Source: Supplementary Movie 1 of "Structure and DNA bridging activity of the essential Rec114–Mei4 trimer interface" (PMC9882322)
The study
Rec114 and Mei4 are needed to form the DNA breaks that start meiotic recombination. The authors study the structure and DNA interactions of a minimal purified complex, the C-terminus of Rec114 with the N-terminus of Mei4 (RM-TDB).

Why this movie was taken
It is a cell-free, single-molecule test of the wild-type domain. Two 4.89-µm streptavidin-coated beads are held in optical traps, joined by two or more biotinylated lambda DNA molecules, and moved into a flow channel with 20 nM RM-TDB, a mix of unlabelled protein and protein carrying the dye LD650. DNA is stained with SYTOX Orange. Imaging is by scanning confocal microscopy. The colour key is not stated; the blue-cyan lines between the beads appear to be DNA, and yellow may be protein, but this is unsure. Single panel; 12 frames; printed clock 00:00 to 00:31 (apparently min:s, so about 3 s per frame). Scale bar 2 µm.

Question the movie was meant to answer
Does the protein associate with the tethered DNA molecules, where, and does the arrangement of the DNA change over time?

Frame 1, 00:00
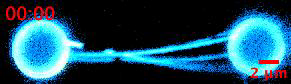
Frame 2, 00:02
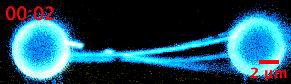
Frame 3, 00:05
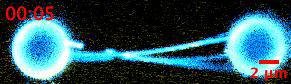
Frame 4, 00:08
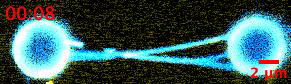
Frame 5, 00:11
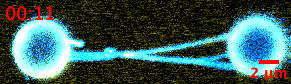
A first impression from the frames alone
The upper 'single' duplex may be two molecules that close together near the anchor as protein arrives. Seen in frames: at 00:00 and 00:02, and faintly at 00:05, a dim wedge of DNA signal diverges above the bright upper strand as it nears the bead. By 00:08 it is gone and the strand is a single, paler line. The notes treat this strand as an unpartnered duplex. Inference: it may hold two DNAs with a short fork near the bead that closes in the same window as the lower pair. That would be a second, independent zipping event. It would also weaken the claim that protein loads on a duplex with no partner. The shrinking haze of stain around the bead could produce the same look.

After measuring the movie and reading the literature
Upper DNA strand is really a closing pair
In this one bead pair, the upper line starts as two DNA strands that split near the right-hand bead and become one line within about eight seconds as protein spreads along it, as arrows in the paper's own figure already mark.

The first reader suspected that the upper line, treated in notes as a lone duplex, is two DNA molecules that split near the right-hand bead and close as protein arrives. The split and its loss are real; the cause is not tested, because there is no recording of this pair without protein and no unsaturated DNA signal.

In the first frames a thinner line leaves the upper side of the bright strand and runs to its own place on the bead. A two-line test finds it in 3 of 3 early frames, with a spacing of about 0.5 um, and in the green channel in none of the 9 later frames. On a single tether in another movie the same test fires in 8 of 351 windows. The bead's glow is several times weaker than the arm in frames 1-3, and the bead does not move. The strand shifts about 2 pixels towards the lost arm. General dimming does not explain it, since the lower arms brighten as the upper line falls by 17%.

Some results went the other way. In a green-minus-red index the test fired again in frames 11 and 12. The green channel, the halo-subtracted arm and the picture show no such reopening, so I put it down to subtracting protein colour from clipped pixels. The arm signal in frame 5 is higher than in its neighbours, and the DNA amount, 1.6-2.6 times the middle line, is only indicative.

Protein timing fits bridging: the track ends near x=200 in frame 3 and reaches the bead one frame later. In the protein-free channel of media-4 a fork becomes clearer as protein leaves, although part of it was there from the start. So the upper line most likely holds at least two DNA segments. Whether both are full tethers, and whether protein rather than the channel change closes them, is inferred from one event.

None of this is new. Figure 5b shows this bead pair with arrows on the upper strand; the first points at the small fork and the next has moved to the bead. The caption says they mark where DNA molecules branch apart, at the ends of protein tracks. The journal version reports coating in 8 of 10 multi-tether trials. Figures s9 and s10 show related events, not this strand.

Nor does it weaken the paper, whose statement that a single duplex is not coated rests on another bead pair. It removes an apparent exception. Only the fork's measured spacing and frame of closure are added here.

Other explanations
1. Shrinking bead halo, about 3%: halo 16-22 units against 82-123 for the arm, and there is a dip between arm and strand.
2. The arm is a dangling or looped DNA folded in, not a second tether: about 20%. Its path is lost once it merges. Not excluded.
3. Flow, focus or rotation change on entering the protein channel: about 15%. Against: no bead shift in the image plane and the lower arms do not move in step. Focus and rotation are untested. The protein background rises in the same frames, so channel entry and closure coincide.
4. General stain loss or dimming: about 3%. Lower arms brighten by 20% and the left bundle falls 4% while the upper falls 17%.
5. One duplex moving between scan lines: about 3%. The same two positions hold in frames 1 and 2, and a single tether gives 2.3% false positives.
6. Reopening in frames 11-12 in the green-minus-red index: treated as an unmixing artefact.

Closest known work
Nearest opened paper: PMC9882322 (source) - same bead pair, same strand, same reading by arrows, no measurement.
PMC10393192 (opened; journal version) - same caption; coating seen in 8 of 10 trials with two or more tethers; none on a single tether.
PMC5681504 (H-NS bridging, AFM pulling; abstract only) - bridging of two DNAs, different protein and method.
PMC13168374 (ComEA; abstract only) - bridging oligomers generate force, different protein.
Left as new: only the numbers for this fork (spacing, frame of closure).

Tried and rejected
BIC for one against two Gaussians: saturated flat tops favour two almost everywhere, so not used. Smoothed peak finding: resolved the arm only in frame 1 at x=218, and in frame 12 gave a second peak at x=221; replaced by the spacing criterion. Green minus red as DNA index: creates false splits under bright protein (a check against), so green and blue are used alone. Bead-edge circle fit unstable; fixed centre used. Absolute DNA counting: not possible in a saturated, compressed overlay. 'The paper's single-duplex claim is weakened': rejected, since that claim rests on the lower bead pair of Fig. 5c.

